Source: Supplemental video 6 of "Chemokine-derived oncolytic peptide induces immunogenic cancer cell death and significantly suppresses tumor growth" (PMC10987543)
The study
The authors test how CKS1, a 24-amino-acid, positively charged peptide derived from a CXC chemokine and first known as anti-angiogenic, acts on cultured cancer cells and on mouse tumours.

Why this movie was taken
It is part of the work on mitochondria in peptide-treated cells. It is a close-up of a 4T1 cell (mouse mammary carcinoma line) in serum-free medium, stained with JC-1 and treated with 100 µM CKS1. JC-1 is a cationic dye that accumulates in mitochondria: red is its aggregate form, seen when mitochondrial membrane potential is high; green is its monomer form, seen when the potential is low. Blue is not explained in the legend; it is probably the nuclear stain Hoechst 33342 listed in the methods. Single panel, fluorescence live imaging, one frame per minute. The printed clock (min:s) runs from -05:00 to 25:00; negative times are before treatment, and CKS1 is added at 0. Scale bar 10 µm.

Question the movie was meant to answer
Does the JC-1 signal change after the peptide is added, and if so, when and how?

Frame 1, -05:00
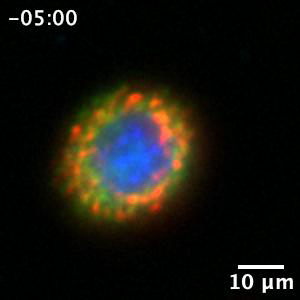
This 4T1 carcinoma cell is keeping its mitochondria charged before any peptide arrives. Respiratory complexes in the inner membrane pump protons out of the matrix, and the resulting voltage, negative inside, drives ATP synthesis and the import of proteins and calcium. JC-1, a lipophilic cation, follows that voltage: it concentrates in well-polarised mitochondria and stacks into aggregates, while dye at lower concentration stays monomeric.

Here aggregate-bearing mitochondria crowd the cytoplasm as spots and short clumps, densest along one flank of the nucleus, so many of them hold a high potential. Monomer signal lies among and around them, which probably reflects less polarised mitochondria, dye free in the cytosol and out-of-focus light; some monomer is normal in a healthy cell. The nucleus, probably marked by Hoechst, is broad and about 16 µm across, with mild internal texture and no sign of condensation or fragmentation. The cell is compact and rounded, perhaps because it is loosely attached, so its mitochondria are packed into a ring around the nucleus.

The experiment asks whether cationic CKS1 disturbs this potential, directly at mitochondria or indirectly through the plasma membrane, whose voltage also governs JC-1 uptake. The remaining minutes before addition will show how stable the baseline is under repeated illumination.

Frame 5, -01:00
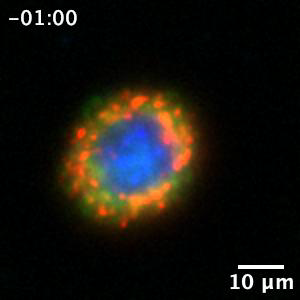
The cell holds its mitochondrial potential through the last minutes before treatment, so proton pumping is keeping pace with the leak and ATP synthesis that draw the gradient down. Aggregate-bearing mitochondria persist all around the nucleus and, if anything, stand out more crisply from about -03:00, while the monomer haze between them thins a little. That could mean slow further loading of JC-1, whose aggregates equilibrate gradually, or slight hyperpolarisation. A small focus shift is at least as likely, since spots and haze sharpen together.

Individual mitochondria shift by about a micrometre or less, and those beside the nucleus come to look like longer, more continuous clumps. This is probably ordinary jostling along the cytoskeleton; at this resolution, touching and fusing look the same. The nucleus keeps its size and texture.

Repeated illumination alone has not depolarised the mitochondria over these four minutes, so a clear aggregate loss soon after addition would be harder to blame on light.

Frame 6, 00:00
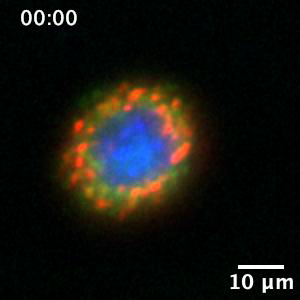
The mitochondria are still polarised at the moment CKS1 is added. Most of the aggregate-bearing spots of a minute ago can be matched one for one, and monomer signal does not rise between them as it would if dye were leaving a collapsing matrix. The peptide may have had only seconds to act, so this frame serves best as the end of the baseline.

The long clumps beside the nucleus now look thinner and partly beaded, with less monomer signal overlying them. Both forms of the dye weaken there together, which fits a small change of focus or cell tilt better than local depolarisation. It also suggests that the clumps were neighbouring mitochondria lying close together, not newly fused ones.

Nucleus and mitochondria have moved together by 1.5–2 µm, so the whole cell was displaced, probably by liquid flow or handling during addition. That fits a loosely attached cell. The nucleus is otherwise unchanged.

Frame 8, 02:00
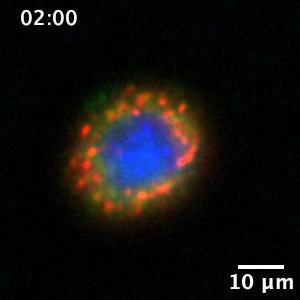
Most mitochondria still hold a high potential two minutes into CKS1 exposure, but the cell's aggregate signal has begun to slide: its total is about 14% lower than at addition, after staying level or rising slightly through the four minutes of imaging before treatment. Nearly every aggregate-bearing spot can still be matched, so this is shallow dimming, not loss of whole mitochondria from the charged pool. Monomer signal falls by a similar fraction, most clearly over the nucleus, so dye is not flooding out of a depolarising matrix.

A parallel fall of both forms fits a focus change, dilution of dye by the added liquid, or dye leaving the cell as well as it fits slight early depolarisation. An immediate, uncoupler-like collapse is unlikely; if the peptide affects mitochondria strongly, it probably needs time to enter the cell or to act through intermediate steps.

Along one flank of the nucleus, a mitochondrial clump separates into distinct beads and a neighbouring rod bends slightly. Tilt or bending of closely packed mitochondria would explain this as well as early fission.

The nucleus is uncondensed. Nucleus and mitochondria travel together about 1 µm each minute, so the earlier displacement was not just a jolt from addition: this is continuing drift of the cell or stage.

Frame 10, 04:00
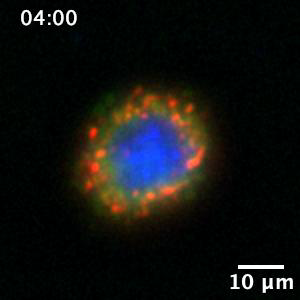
Most mitochondria still hold a high potential four minutes into CKS1 exposure, but the slow fall in aggregate signal continues and is becoming uneven: the total is now about a fifth below its level at addition. Along the nuclear flank where a clump had separated into beads, several beads fade progressively through 03:00 and 04:00, leaving mixed monomer and weak aggregate signal. A spot on the opposite side of the cell also fades by 04:00. The thick clump nearby and most of the bright outlying spots hardly change, so this is not a cell-wide collapse.

Patchy depolarisation would look like this, because dye leaving a matrix breaks its aggregates into monomers. Monomer signal rises only slightly, however, mainly around the nuclear margin, and mitochondria tilting out of focus could dim in the same way. A continued loss that spreads to the bright spots would favour depolarisation.

The nucleus remains broad and uncondensed, and the whole cell keeps drifting at just under 1 µm per minute.

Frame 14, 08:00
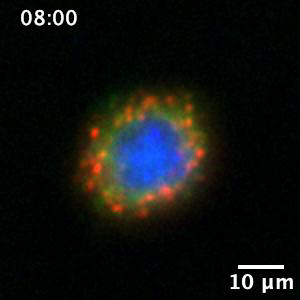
The loss of aggregate signal is spreading slowly, mitochondrion by mitochondrion, while others in the same cytoplasm stay charged. The thick clump beside the nucleus, still bright at 05:00, separates into two parts by 06:00; its inner part then fades, leaving one bright bead at the outer end by 08:00. Several spots on the same side dim over the same minutes. Across the cell, one mitochondrion shifts from mostly aggregate to mixed aggregate and monomer signal, as expected if its potential falls, although its close neighbours stay bright.

This strengthens the case for patchy depolarisation, since a previously persistent clump is now affected. Uneven peptide access or different tolerance of stress could explain the patchiness. The monomer haze around the nucleus rises only slightly, so tilt, defocus or aggregate bleaching could still contribute; the clump's separation is not proof of fission.

The nucleus remains uncondensed, and the steady cell drift has largely stopped.

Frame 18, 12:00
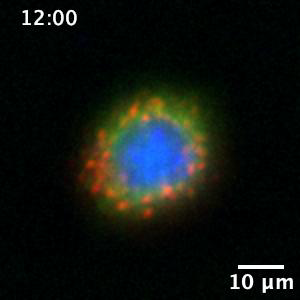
The mitochondria are now losing potential more widely, and released JC-1 is probably building up in the cytoplasm. Spots that had withstood eight minutes of CKS1 give way: two bright outlying mitochondria on opposite sides of the nucleus stay strong through 10:00, then dim over the next two minutes. Where several spots fade, at the end of the cell away from the remaining beads, diffuse monomer signal rises, mostly after 10:00. This opposite change in the two dye forms is what was missing earlier; bleaching or tilt alone would not readily produce it, though slight defocus may be spreading the haze.

Many weaker aggregate-bearing spots persist, especially along the opposite flank, so the loss remains graded and incomplete. Its delay suggests accumulating stress, perhaps from peptide entry or calcium overload opening permeability pores, but JC-1 cannot identify the cause. Because the monomer stays in the cell, a leaking plasma membrane is not evident yet. The nucleus remains uncondensed.

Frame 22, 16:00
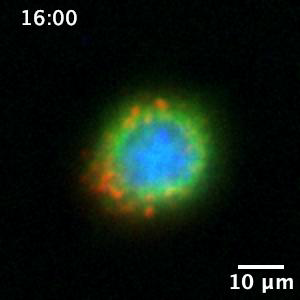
The 4T1 cell's mitochondria move from piecemeal to widespread depolarisation, with a clear acceleration. From 12:00 to 14:00 most aggregate-bearing mitochondria hold steady, so the earlier haze was at most a modest prelude. Between 14:00 and 16:00, mitochondria along one flank of the nucleus pass from aggregate through mixed to mostly monomer signal almost together, while monomer brightens around the nucleus and over it. This opposite change at traceable mitochondria is hard to explain by defocus or bleaching; JC-1 is probably leaving the matrix and spreading through the cytosol, perhaps into the nucleus.

A cluster on the opposite flank and a few spots elsewhere keep aggregates, so the collapse is still incomplete. Near-synchronous loss on one side suggests a shared trigger there, such as local peptide entry or a calcium rise opening permeability pores, though neither is measured. The cell still retains monomer, which argues against gross dye leakage but not subtler membrane damage. The nucleus remains uncondensed.

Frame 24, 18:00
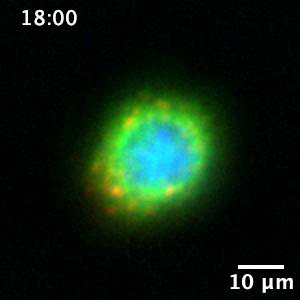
Depolarisation now reaches the flank that had held out, so most of the cell's mitochondria have lost the potential needed to keep JC-1 aggregated. The aggregate-rich cluster there breaks down by 17:00, leaving one strong bead, while the outlying mitochondria at both ends of the cell dim to mixed signal. Monomer rises around the whole nucleus and over it, steeply in both minutes, and gains about a third in total between 16:00 and 18:00. The nucleus and several traceable spots stay in place, so focus drift cannot easily explain this opposite change.

The collapse therefore crossed the cell in a few minutes rather than staying local. A shared signal such as cytosolic calcium, or peptide spreading inward, could do this; falling ATP might worsen it. These are guesses.

A few mitochondria beside the nucleus still carry aggregates, now mixed with monomer, though overlying haze contributes to that mixture. The monomer accumulates inside the cell, so there is still no gross leakage, and the nucleus shows no apoptotic condensation or fragmentation.

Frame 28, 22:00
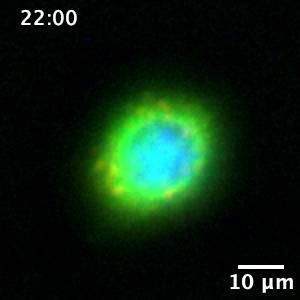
Depolarisation is nearing completion as most of the last strongly charged mitochondria give way one by one. A bright spot on one flank loses over 40% of its aggregate signal by 19:00, and most outlying spots at the neighbouring end of the cell are gone by 20:00. The brightest remaining bead there keeps its full aggregate signal through 20:00, passes to mixed signal at 21:00 and is mostly monomer by 22:00. Its long resistance and loss within about two minutes suggest that individual mitochondria cross a threshold, as permeability-pore opening could produce, rather than all draining gradually. Another bead beside the nucleus weakens only a little under the monomer haze, so the loss is still incomplete.

Monomer brightens around and over the nucleus until about 20:00 and then levels off, as expected if little aggregated dye is left to release. Its display is clipped over much of the nucleus, but the dimmer rim of the cell levels off too. A few weak spots appear and fade from minute to minute; movement through focus is the simplest reading, although brief flickers of potential occur in light-stressed mitochondria of other cells (PMC4244163).

A faint monomer-filled bulge becomes visible at the edge of the cell beyond the bright bead by about 20:00. It could be an early bleb, or a thin margin now bright enough to see. The cell still retains the dye, arguing against gross membrane rupture so far, and the nucleus remains broad and uncondensed.

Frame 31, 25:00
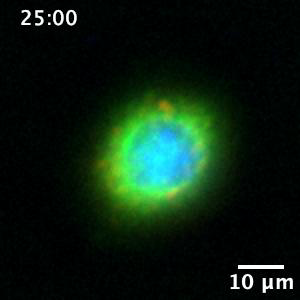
Most mitochondria stay depolarised to the end, and the cell may now be starting to lose monomer as well. Monomer changes little through 24:00, then drops by about 10% around and over the nucleus by 25:00. With few aggregates left to supply it, JC-1 may be leaking out, perhaps through a permeabilised or depolarised plasma membrane. Neighbouring cells in the wider view of this recording dim less in that frame, which favours a change in this cell, but a drop seen in one frame could still be an illumination or focus effect. Much of the dye remains inside, so the cell has not burst.

The mixed spots along one flank fade further, while an aggregate-bearing clump at one end of the cell gains about 40% in aggregate signal between 22:00 and 25:00. That rise begins before the monomer over it thins, so thinning alone does not explain it. A spot on the opposite flank also brightens up to 24:00 and dims again by 25:00. Movement into focus is the simplest cause; brief, partial recharging of a few surviving mitochondria is possible.

The nucleus remains uncondensed. In this cell, aggregate signal slips from the first minutes after CKS1, fades in patches from about 4 minutes and collapses broadly from 14 to 18 minutes, a delay that fits an indirect or cumulative effect. Without an untreated cell, accumulated light stress remains a possible contributor.

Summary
Respiratory-chain proton pumping keeps the mitochondria of this 4T1 cell charged, and that voltage concentrates JC-1 into aggregates. From -05:00 to -01:00 the aggregate signal is steady, so the potential is stable before CKS1. In the first two minutes after addition nearly all mitochondria stay charged, but total aggregate signal slips by about 14%, with a parallel fall in monomer. From about 04:00 individual mitochondria lose aggregate signal while neighbours keep theirs, and by 12:00 several that had resisted have dimmed too. After a lull to 14:00, depolarisation accelerates: mitochondria on one flank convert to monomer signal by 16:00 and the opposite flank follows by 18:00, while monomer builds up around and over the nucleus until about 20:00. Most remaining holdouts give way by 22:00. At 25:00 monomer dims by about 10%, a few weak aggregate-bearing spots remain or even brighten, and the nucleus is still broad and uncondensed. Probably a slowly accumulating stress, such as peptide entry or calcium overload, pushes mitochondria past a tolerance limit; the movie does not show which.

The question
Yes, JC-1 changes after CKS1. Aggregate signal starts a shallow decline soon after addition, fades in patches from about 04:00 and is about 30% lower by 08:00–12:00. The main shift to monomer runs from 14:00 to 18:00 and is nearly complete by 22:00. Falling aggregate with rising monomer indicates lost mitochondrial potential better than bleaching or defocus would; the dimming before 10:00, when monomer hardly rises, is less certain. In the wider view of the same experiment aggregate signal also falls in most other cells after addition, but by a median of about a third by 25:00 against half in this cell, so this cell is a strong responder. That wider view also shows a monomer step at 00:00, but as a uniform baseline shift, so it is poor evidence of an instant effect. The movies answer when and how clearly for this cell, but only partly whether CKS1 is the cause: without a vehicle-treated cell imaged equally long, light stress and serum-free medium remain possible contributors. Plasma-membrane depolarisation could also lower JC-1 uptake.

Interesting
1. Mitochondria fail unevenly, then almost together on one flank before the other (04:00–18:00). This could mean individual thresholds followed by a shared signal, such as calcium or spreading peptide. In the same study's labelled-peptide movie, CKS1 floods one 4T1 cell abruptly at about 06:40, so membrane breach within this time window is plausible. The sequence is fairly sure, the mechanism a guess. Test: labelled CKS1 and a calcium reporter in JC-1-free cells carrying another potential dye, with and without cyclosporin A to block the permeability pore; for another cationic peptide, LTX-315, cyclosporin A did not prevent killing (PMC4694939).

2. The cell loses potential without nuclear condensation and keeps much of its monomer. This could be a stage before membrane rupture: calcein-loaded 4T1 cells in a companion movie keep their dye to about 18 minutes and half of that signal is gone by about 25. LTX-315 likewise kills without chromatin condensation (PMC4694939). The absence of condensation is sure, its meaning is not. Test: longer imaging with annexin V, a caspase reporter and a membrane-impermeant dye; the last would also show whether the monomer drop at 25:00 is leakage and whether the faint bulge seen from about 20:00 is a bleb.

3. Clumps beside the nucleus become beaded before fading (00:00–08:00). This might be fission, but tilt or separation of neighbours would look similar; low confidence. Test: a potential-independent matrix marker in 3D, with Drp1 inhibited.

